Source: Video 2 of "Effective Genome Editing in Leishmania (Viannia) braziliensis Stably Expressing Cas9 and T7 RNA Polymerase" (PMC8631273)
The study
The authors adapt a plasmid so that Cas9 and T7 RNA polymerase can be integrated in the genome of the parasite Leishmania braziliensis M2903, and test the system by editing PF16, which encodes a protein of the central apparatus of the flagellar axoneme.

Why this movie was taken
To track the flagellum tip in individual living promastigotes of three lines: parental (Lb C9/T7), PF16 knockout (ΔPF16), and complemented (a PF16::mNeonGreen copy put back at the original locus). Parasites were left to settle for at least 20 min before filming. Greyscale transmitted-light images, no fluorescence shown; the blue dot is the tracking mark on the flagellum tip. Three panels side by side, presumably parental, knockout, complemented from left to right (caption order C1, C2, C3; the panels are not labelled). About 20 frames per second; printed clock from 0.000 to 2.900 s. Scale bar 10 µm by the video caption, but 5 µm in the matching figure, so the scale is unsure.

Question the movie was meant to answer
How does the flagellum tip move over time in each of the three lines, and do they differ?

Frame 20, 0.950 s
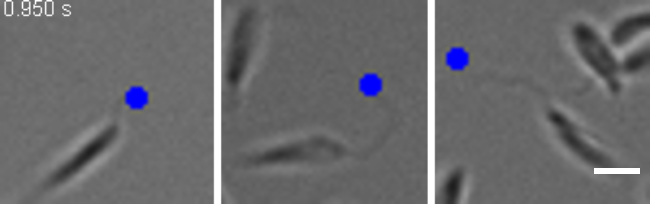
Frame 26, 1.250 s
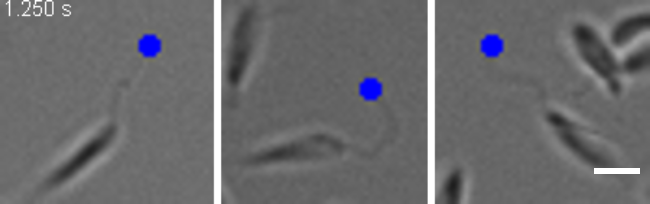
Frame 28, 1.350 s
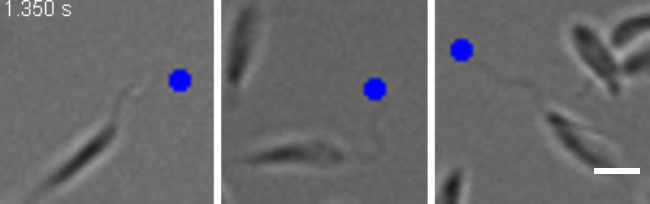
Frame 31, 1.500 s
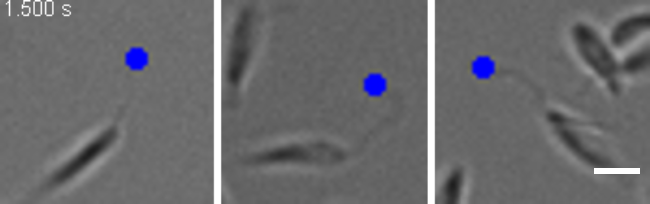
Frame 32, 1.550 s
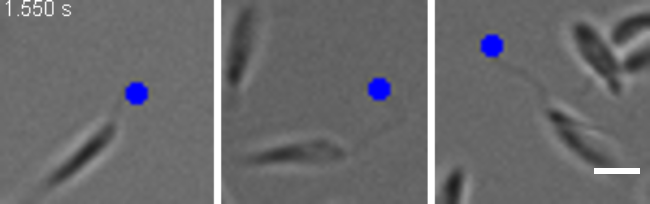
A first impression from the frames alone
Motion may be anchored at opposite ends: the parental body stays put while its tip moves, but the knockout body rocks while its tip stays put. Seen: at 1.300 s the knockout body is tilted by roughly 10 degrees relative to 1.350 s and its profile changes, yet its tip moves only about 0.1 scale bar. The parental tip moves by up to 1.3 scale bars per frame elsewhere in the movie while its body hardly changes angle. Known: promastigotes can attach to surfaces by the flagellum. Inference: the knockout may be held at or near its flagellum tip and the parental cell by its body, so tip displacement would underestimate force production in the knockout. Some of the measured difference could come from where each cell is attached, not only from PF16.

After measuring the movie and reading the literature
Knockout body rocks, but tip anchoring is unproven
In one knockout parasite the front of the body rocks while the flagellum tip moves little, but its tail end stays as still as the parental cell's does, so the movie does not show the two cells held at opposite ends, although a loose hold on the knockout's outer flagellum remains possible.

Not testable here, and needed: contact imaging, free-floating cells, and many cells per line. There is one tracked cell per line, so nothing below extends to the lines.

A flagellum pushes on the cell at one end and on the fluid along its length, so what appears to move depends on what is held. The first reader suggested that the PF16 knockout is held by its flagellum tip and the parental cell by its body, so that tip tracking underrates the knockout.

What was seen is real. Figure 7B confirms the panel order. Between frames 27 and 28 the knockout body turns 12 degrees while its tip mark moves 0.1 scale bar; the parental tip jumps up to 1.3 bars while its body angle varies by 0.8 degree SD. Bystander bodies are still, so this is not drift; the one bystander knockout body measured does not rock. The rocking is episodic, with four steps above 5 degrees, and weaker in the second half.

The opposite-ends idea fails. The knockout's posterior end is also still (0.6 px SD), and it pivots near there, at nearly the same place as the parental cell, in both halves of the movie.

Whether the knockout's distal flagellum is partly held stays open. Against a fixed hold, the tip wanders about 22 by 26 px and over the whole movie moves as much as the middle (ratio 1.03, range 0.80-1.22). For a soft hold or drag, in the reader's own frames the tip is the quietest point (3.9 px, against 7.5 at the base and 9.0 at the most mobile middle part), and it stays quieter than the middle once slow drift is removed. In Video 1, three of four scorable knockout flagella change tip position and one keeps a steady distal part; most chosen bodies are still but one turns.

I favour, at about 50%, slow irregular residual bending that pushes about the front of a loosely resting body. A soft distal hold is next at about 35%.

The reader's wider caution has some value: correcting for body motion raises the knockout's mean tip step from 4.2 to 6.5 px, still far below 23.1 and 16.4 px in the other two cells. The tracking is the larger worry: the traced parental flagellum ranges from 28 to 103 px, so its mark often follows an out-of-plane or lost end, and most knockout steps are at the tracking grid's size.

The paper plots tip speed and path; the passages read say nothing on body motion or attachment. PF16 paralysis is well known. This is a modest measurement caveat, not new biology.

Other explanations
1. Soft restraint of the knockout's distal flagellum (glass contact or drag) together with a resting posterior, about 35%, raised after a check. For: tip quietest in frames 23-30, flat spread profile, steadier in the lab frame, Video 1 cell B, steady traced length 117±8 px fitting an in-plane flagellum. Against: tip wanders 22 x 26 px, so not a fixed point; base and tip motion uncorrelated (r=0.06); no contact image.
2. Opposite-end anchoring as the first reader put it (knockout by tip alone, parental by body), about 5%. Against: the knockout posterior is as still as the parental one, with nearly the same pivot.
3. Resting or attachment differs by chance between three selected cells, independent of PF16; compatible with any of the above and cannot be excluded with one cell per line. For: bystander knockout body still (0.22 deg), and Video 1 knockouts vary (still bodies, one turning body).
4. Tracking artefact enlarges the contrast: very likely contributes (parental traced length 28-103 px; knockout steps at grid size). It cannot create the body rocking, measured without the dots.
5. Drift or focus: rejected, bystanders are still in the same frames.

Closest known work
Nearest: PMC6615630 (opened, passages): L. mexicana ΔPF16 paralysed, among the least motile cells keeping a long flagellum, 14% curled. Same gene and lost propulsion; passages read give no body rocking or anchoring. What is left as new is only the single-cell description of body rocking about the posterior.
PMC5733176 (opened, passages): L. donovani ΔPF16 loses motility, filmed 10 s and tracked as spots.
PMC5451818 (opened, passages): PF16 tagging and toolkit.
PMC6392502 (opened, passages): trypanosome central-pair loss causes paralysis; cites Branche 2006 on PF16, not read.
PMC12637542 (opened, passages): 200 Hz midline tracing separating body and flagellum; even parental L. mexicana can show slow aperiodic motion; ΔPF16 is the paralysed control.
PMC6333917 (opened, passages): L. mexicana waveform analysis tracks body rotation with the flagellum base as centre; no PF16 in passages read.
PMC5680276 (abstract only): tethered human sperm rotate about the tethering point, the general kind of effect.

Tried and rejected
Opposite-end anchoring: rejected as stated, because both cells pivot near the posterior end. My first claim that the knockout tip moves as much as its middle holds over the whole movie (ratio 1.03) but not in frames 23-30 or after high-pass filtering, so it was narrowed. My first count of still Video 1 bodies was of chosen bodies; one other turns. Drift and repeated frames: rejected. First segmentation of the knockout's right end (SD 14.8 px) failed on the pale anterior and was replaced. Video 1 ridge tracking beyond row 60 is unreliable and not used. A check failed. Flagellum tracing is a least-cost path on a faint line forced to end at the dot.

